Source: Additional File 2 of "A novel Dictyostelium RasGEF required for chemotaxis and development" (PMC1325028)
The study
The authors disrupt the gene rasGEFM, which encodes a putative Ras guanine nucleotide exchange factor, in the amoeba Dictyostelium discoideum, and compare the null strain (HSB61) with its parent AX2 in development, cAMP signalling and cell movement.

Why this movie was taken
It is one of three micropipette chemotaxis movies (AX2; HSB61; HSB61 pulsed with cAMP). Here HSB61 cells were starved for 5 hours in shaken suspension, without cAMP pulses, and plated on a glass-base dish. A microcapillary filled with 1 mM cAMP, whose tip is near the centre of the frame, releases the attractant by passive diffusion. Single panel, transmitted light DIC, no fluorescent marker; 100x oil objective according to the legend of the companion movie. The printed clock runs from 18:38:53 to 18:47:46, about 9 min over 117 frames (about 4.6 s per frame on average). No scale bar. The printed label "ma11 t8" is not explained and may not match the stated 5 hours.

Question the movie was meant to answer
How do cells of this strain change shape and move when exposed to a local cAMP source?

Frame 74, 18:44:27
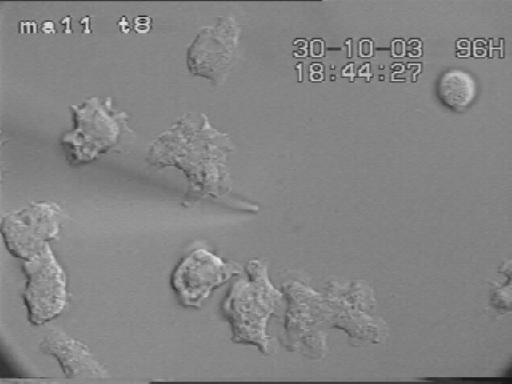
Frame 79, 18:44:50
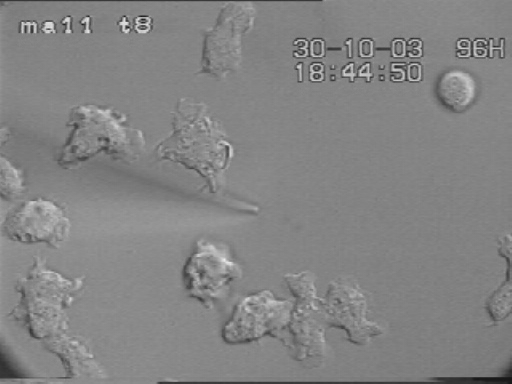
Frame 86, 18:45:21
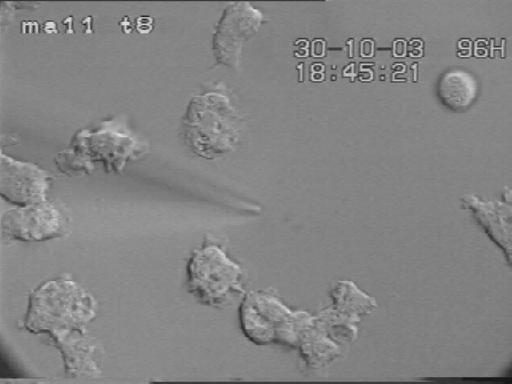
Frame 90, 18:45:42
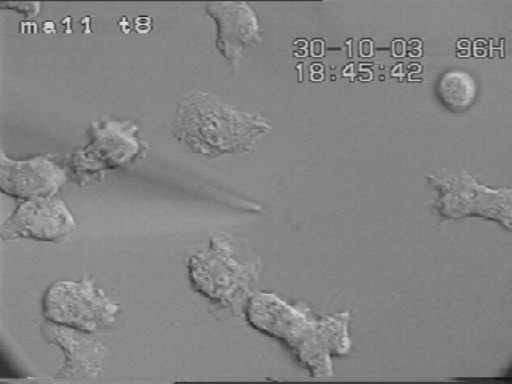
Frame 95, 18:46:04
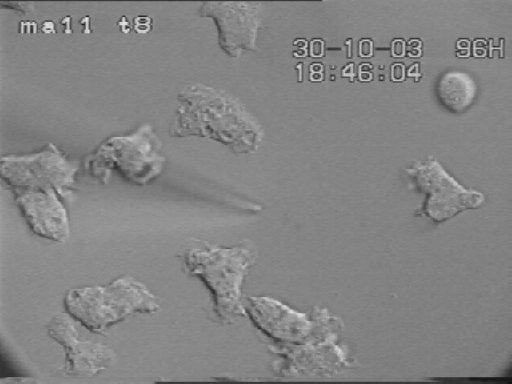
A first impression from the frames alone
Several separated cells round up in the same half-minute or so before source-directed movement begins. Seen: between about 18:44:41 and 18:45:26 the edge cell becomes nearly circular, the left cluster cell trades many projections for a rounded outline, the elongated neighbour compacts, and the formerly linked amoeba becomes an oval with fine spikes all round. Several of them then extend fronts at least partly toward the source from about 18:45:42. Known: Dictyostelium given a sudden rise in cAMP transiently rounds up ('cringe'), then sends out new pseudopods. Inference: the late response may follow a sudden cAMP rise, such as delayed capillary delivery, a change in flow or a relayed pulse. That differs from the slow gradient build-up or slow gain in sensitivity proposed in the notes. Cells would be resetting polarity through a rounded state. The left cluster cell fits: it pointed away at 18:43:36, rounded, then pointed partly tipward. Against it: the rounding is staggered, the shaft cell stays ruffled, and some cells had just lost contacts, which can also cause rounding.

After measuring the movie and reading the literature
Rounding of cells shows no common timing
Two well-measured amoebae do become rounder at about the same moment in the middle of the movie, but three others measured the same way do not, the match is no better than chance once the choice of cells is allowed for, and cells also round up singly earlier in the movie.

What could not be tested comes first: there is no dye or signalling reporter, so the cause of any rounding is unseen, and two of the four named cells (the edge cell and the cluster's neighbour) could not be outlined reliably.

The first reader saw four amoebae round up at about 18:44:41-18:45:26 and suggested that a sudden cAMP rise made them 'cringe' before turning to the capillary. Individual rounding is real. The cluster cell is roundest at frames 79-86 (circularity 0.82) and the formerly linked cell at 84-87 (0.76). By eye the edge cell is compact from about 75 to 83.

Shared timing is not shown. Of five cells with usable outlines, two are rounder than usual in frames 77-86, one is average and two are less round, including the cell on the capillary shaft. The five-cell average is what time-shifted traces give (p=0.44), and a shared bump of 0.10 would have been found in 37 of 40 trials. Against this, the two rounding cells alone give p=0.041; but they were picked for rounding, and when the best pair in any window is sought in shuffled data too, p is 0.109 for circularity and 0.82 for solidity. Over the whole field new area is gained at the ordinary rate; loss is highish (90th percentile) but there is no net retraction. At least two cells round singly earlier, at frames 9-33 and 33-51. Tip and stage are steady.

Movement to the source does not clearly begin afterwards: the two rounding cells get no nearer over frames 90-102, the shaft cell had approached since frame 60, and only the left elongated cell makes a tipward run.

In the companion movies, by eye, cells mostly stay elongated as the capillary is moved. One exception is three touching cells near the tip in the pulsed movie, compact around a later move; they were compact already before it.

The likeliest account is that each cell extends and retracts on its own schedule, with some compaction when contacts change. This is inferred. The paper describes continual lateral extension and retraction in this strain, and Figure 13 adds nothing against it. Its Figures 14B and 7A, a very weak actin response after 4 h of pulsing and baseline cAMP until 6 h, make a cringe or a relayed pulse less likely, with the caveat that the 't8' label leaves starvation time uncertain. Spontaneous shape cycles are published for wild-type cells (PMC2581918). A weak signal reaching only the two nearest traced cells is not excluded. The finding is ordinary.

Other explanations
1. Cringe to a sudden cAMP rise (delayed delivery, flow change), including one felt by only the nearest cells: about 7%. For: D (about 80 px) and G (about 95 px) are nearest the tip among traced cells, overlap, and spread afterwards. Against: peaks of named cells spread over tens of seconds, where a cringe starts within seconds (established knowledge; F-actin peaks at about 5 s in Fig. 14A and 14C); HSB61 after 4 h of pulsing has almost no actin peak (Fig. 14B, about 1.1-fold), though unpulsed cells were not assayed; no protrusion pause; steady tip.
2. Relayed cAMP pulse: about 4%. Could explain staggering; but unpulsed HSB61 cAMP is at baseline until 6 h (Fig. 7A; about 6 pmol per 10^7 cells at 8 h if 't8' is the true time) and relay is said to be reduced.
3. Contact loss or new contact as the only cause: about 7%. Fits A, B and perhaps D, not G.
4. Drift, focus or outline error: about 2%. D and G rounding is plain to the eye and the stage is steady.

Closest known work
PMC1325028 (source; opened): nearest. Same cells; reports repeated lateral extension and retraction without polarity; does not address timing between cells.
PMC2581918 (opened, passages): unstimulated wild-type cells show elongation, rotation and oscillation shape patterns; rotation and oscillation periods 2.5-3.5 min. Same kind of cycling; differs in strain and absence of cAMP.
PMC2864235 (opened, passages): motility as cycles of protrusion and contraction, measured in chemotaxing Dictyostelium; no collective rounding.
PMC1368985 (opened, passages): calls actin polymerisation to cAMP the 'cringe' reaction and reports drug-induced rounding; no late rounding to a capillary.
PMC3795335 (opened, passages): cAMP responses and roundness measures in receptor mutants; no late shared rounding in passages read.
Left as new: nothing established; only the negative timing result in one movie.

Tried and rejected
First segmentation lost thin cells and caught the capillary; replaced by median-subtracted masks. Label propagation merged A/B and E/F; replaced by hand-seeded splitting, in which E/F still swap. Raising the threshold to isolate E failed. A, E and F were therefore left out of the main test, so half of the first reader's four named cells (A, E) are judged only by eye. Axis ratio is a weak detector (17/40 at +0.10). Shuffling 38 frames has limited power for events in two cells. Block-wise circularity in all movies had too few isolated outlines to decide anything. Literature searches for 'cringe' returned no paper describing its shape time course that I could use.

